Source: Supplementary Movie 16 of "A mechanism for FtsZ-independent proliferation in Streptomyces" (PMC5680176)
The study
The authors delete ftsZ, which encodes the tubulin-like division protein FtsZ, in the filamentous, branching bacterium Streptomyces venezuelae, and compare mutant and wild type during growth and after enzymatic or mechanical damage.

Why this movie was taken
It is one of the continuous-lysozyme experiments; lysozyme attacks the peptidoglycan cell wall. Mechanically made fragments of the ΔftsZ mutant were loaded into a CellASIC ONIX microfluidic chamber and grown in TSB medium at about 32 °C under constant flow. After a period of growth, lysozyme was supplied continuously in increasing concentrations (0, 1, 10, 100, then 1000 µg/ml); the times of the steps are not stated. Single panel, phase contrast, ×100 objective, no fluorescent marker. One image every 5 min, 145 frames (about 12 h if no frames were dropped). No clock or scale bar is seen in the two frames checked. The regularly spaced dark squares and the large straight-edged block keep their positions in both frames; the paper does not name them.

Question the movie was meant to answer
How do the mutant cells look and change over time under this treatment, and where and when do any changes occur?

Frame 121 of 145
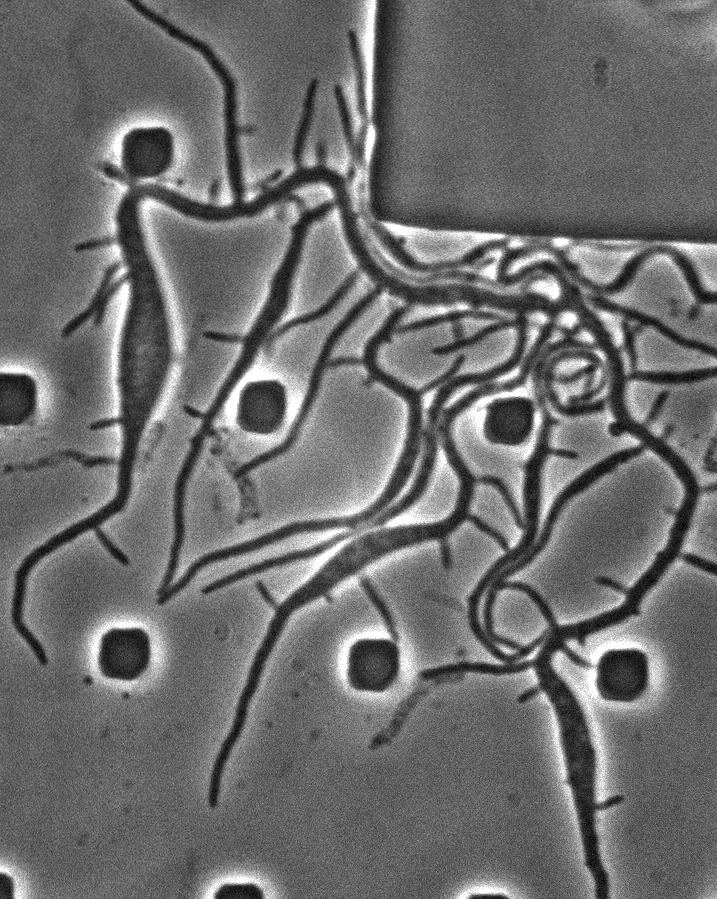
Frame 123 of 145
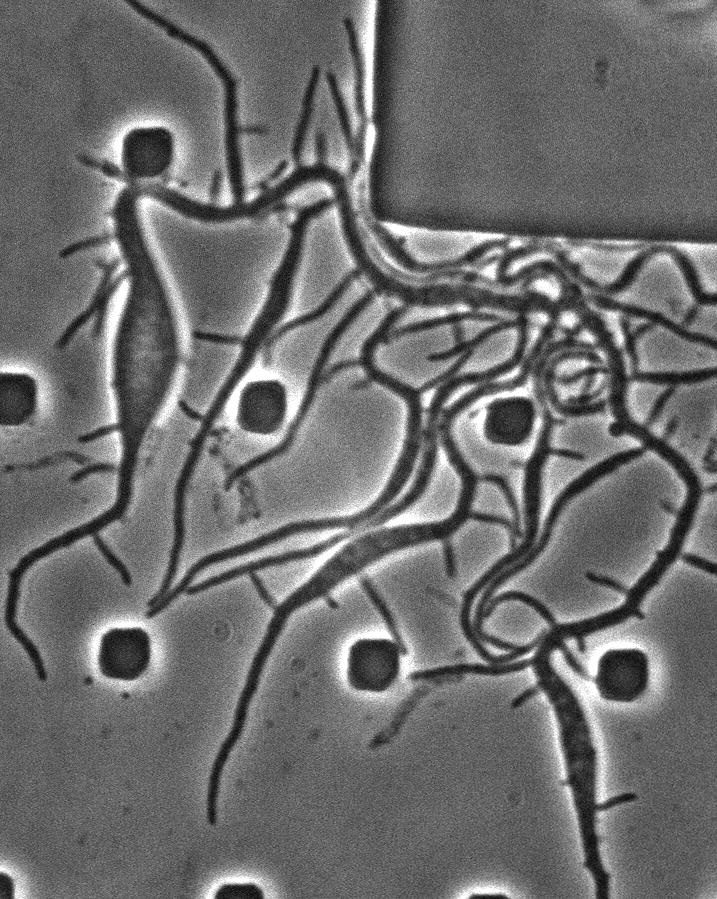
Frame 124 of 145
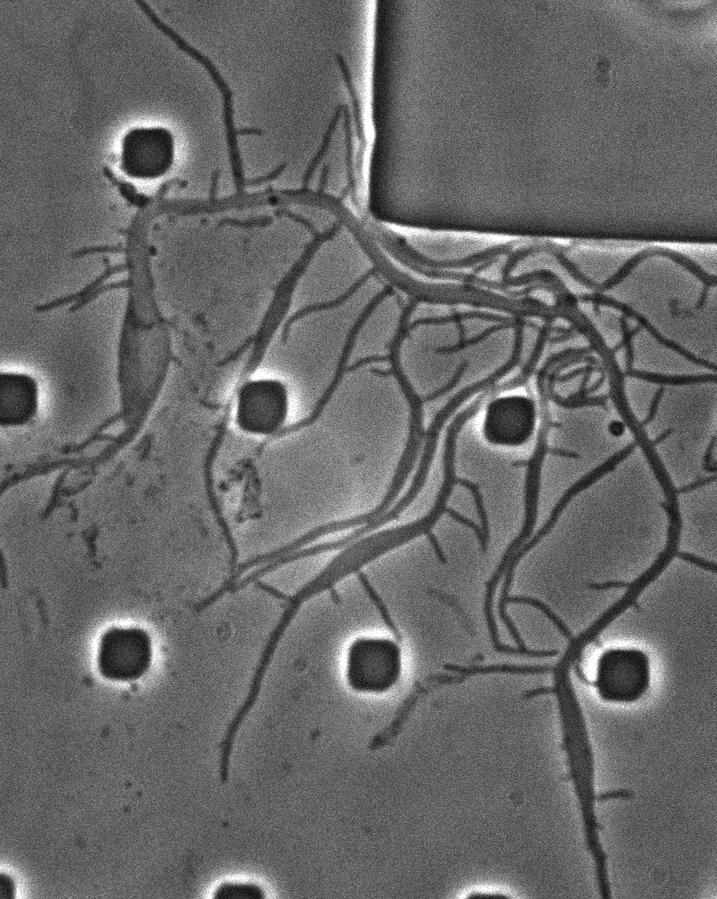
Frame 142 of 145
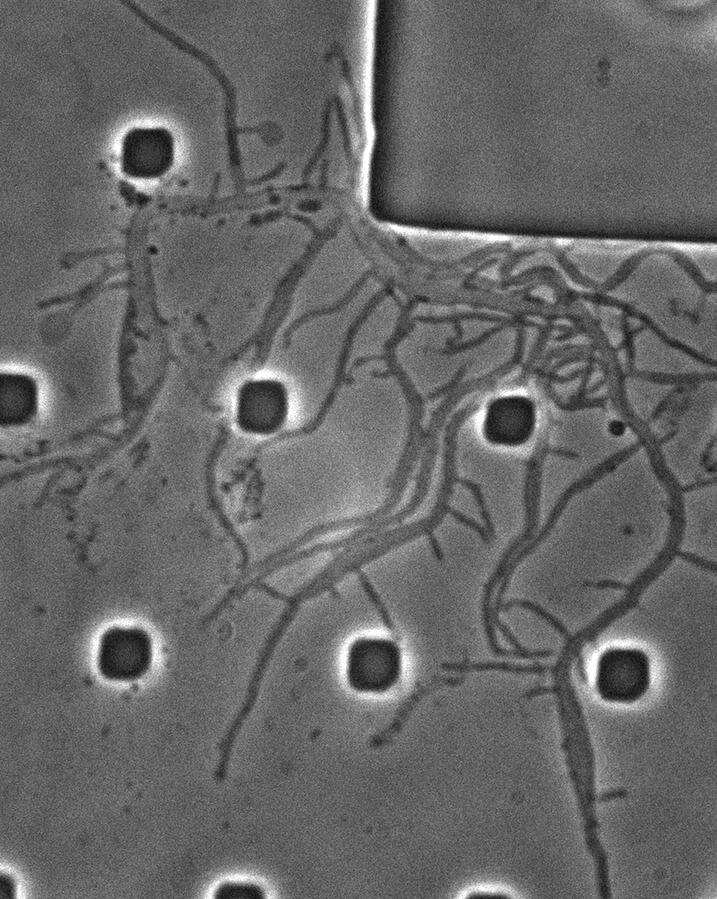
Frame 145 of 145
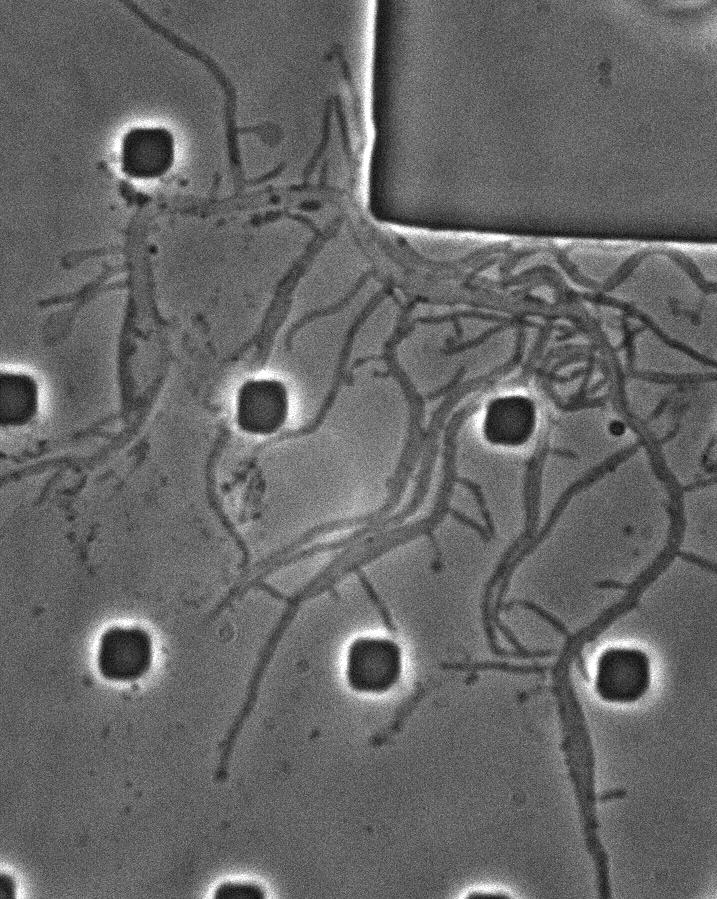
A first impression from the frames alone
A dense oval body condenses in, or on, the emptied hypha. Seen: after the burst this pale segment contains or overlaps an elongated grey stretch at frame 128, which becomes a compact dark oval by about frames 136-140 and then stays. Most of the surrounding hypha fades. Inference: a membrane-bound portion of cytoplasm may have sealed and contracted inside the wall, which would be notable without FtsZ. Coagulated cytoplasm, a condensed nucleoid or debris lying on the wall would look similar. The notes report bodies extruded at branch ends but not this one.

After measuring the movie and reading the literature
Spilled cell contents shrink beside a burst filament
In one place in one movie, about ten minutes after an enzyme burst a filament of division-deficient Streptomyces, a grey patch appeared at its side and then shrank and darkened into a small fixed oval, probably condensed leftover cell contents, though nothing in the movie tests what it is made of or whether a membrane surrounds it.

What cannot be tested comes first: phase contrast shows neither membrane, DNA nor wall, and this is a single object. Whether it is enclosed, what it contains and whether it lives are open.

What is seen is firm. The colony bursts between frames 123 and 124. For two frames the older segment near the block corner is a pale tube. At frame 126 a grey patch appears along its lower side. Pixels outside the old hypha outline, formerly background, darkened from -10 to +15 by frame 131, while a nearby halo strip changed less; a tighter region clear of the neighbouring thin hypha gave -10 to +20. So the body did not simply condense within the original outline, although a bulged wall around it is possible.

After frame 131 it shrank. Area roughly halved at three thresholds (581 to 287, 497 to 229, 354 to 178 pixels), peak contrast rose to 61, and the neighbouring hypha faded to near background. It stayed in place and focus was steady. Only 1 of 4 bodies followed in this movie did this; the three blebs did not.

Several measurements temper the reading. Summed contrast doubled between 126 and 131, so the first phase was accumulation, not contraction. Its later fall ranged from 49% with a fixed region to 23% with local background, so real loss of material is not established. Some early area in my first series was hypha or neighbour.

I favour leftover cell contents that escaped sideways and condensed (about 50%). A sealed pocket of cytoplasm is the main rival (about 25%); against it, a sealed body in unsupported medium should swell and become round, and this one shrank and stayed oval. That is inference.

The exact sequence was found in 0 of 5 other movies. The three mutant movies each keep some dense remnants: granular bleb contents in Movie 17, two tracked islands in Movie 18, of which one rounds up, and dark discs in Movie 19. These differ among themselves. Three wild-type lysed segments viewed closely gave no dense oval, too few for a genotype claim.

The paper reports one-step lysis and treats membrane accumulations as products of death; Figs 2i, 3, 5 and Supp Fig 5 neither mark nor discuss this oval. The nearest outside paper opened describes membrane extruded through enzyme-made wall holes in dying Bacillus. What is new is one time course. The better follow-up is the rounding island in Movie 18, with dyes and lysozyme washout.

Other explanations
1. Membrane-sealed cytoplasm contracting, inside a bulged wall or outside it (about 25%, raised). For: smooth outline, persists to the end; a loss as low as 23% with local background does not exclude a nearly closed body; one Movie 18 island rounds from 26x11 to 17x15 px with area 235 to 202 and steady contrast. Against: in plain TSB a sealed body should swell and round up, whereas this shrinks and stays oval (27x14); no regrowth in the 19 frames after onset, under continuing lysozyme. Membrane untested.
2. Another short hyphal piece or side branch swinging in and collapsing (about 12%). For: thin hyphae moved at the burst; summed contrast rises at first. Against: begins diffuse and wider than a branch, and the neighbouring thin hypha stays visible.
3. Debris or lysate from elsewhere caught and compacted there (about 8%). For: contrast is added over 126-131 under constant flow. Against: no arriving object seen at 5-min spacing.
4. Focus, halo or display artefact (<5%). Against: steady pillar sharpness, neighbours fading in the same frames; halo fading affects numbers but cannot make the oval.

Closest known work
Nearest outside the source: PMC5589764 (opened). Bacillus subtilis endolysin makes wall holes; membrane material is extruded and rounds up; dying cells become ghosts with largely intact wall; lysozyme also raises vesicle output. Same: extrusion through a damaged Gram-positive wall. Differs: small vesicles, no slow darkening contraction.
PMC5680176 (source, opened): post-lytic membrane accumulations and a branch-resealing model.
PMC6279842 (opened): S-cells extruded at hyphal tips in high osmolyte; living and round.
PMC4834629 (opened): explosive lysis of Pseudomonas round cells; seconds to minutes.
PMC8748795 (opened): sepX mutant lyses often; no such body in the passages read.
PMC4990651, PMC4909990 (abstracts only): cross-membranes.
Left as new: one time course (n = 1) of a side patch becoming a compact oval over roughly an hour after lysis.

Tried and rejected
Gaussian fit for conserved contrast: offset hit its bound to frame 133 and the fitted volume tracks the offset, so it was not used as mass. 'Summed contrast halves' withdrawn: 23-49% depending on background. Whole-field search for late darkening: dominated by moving hyphae, so useless for counting; the oval was not in the top 20 listed. Registration before frame 124 failed at one pillar crossed by hyphae; only 124-145 used. No sharp wall outline round the body could be resolved, so inside versus outside the wall stays open.

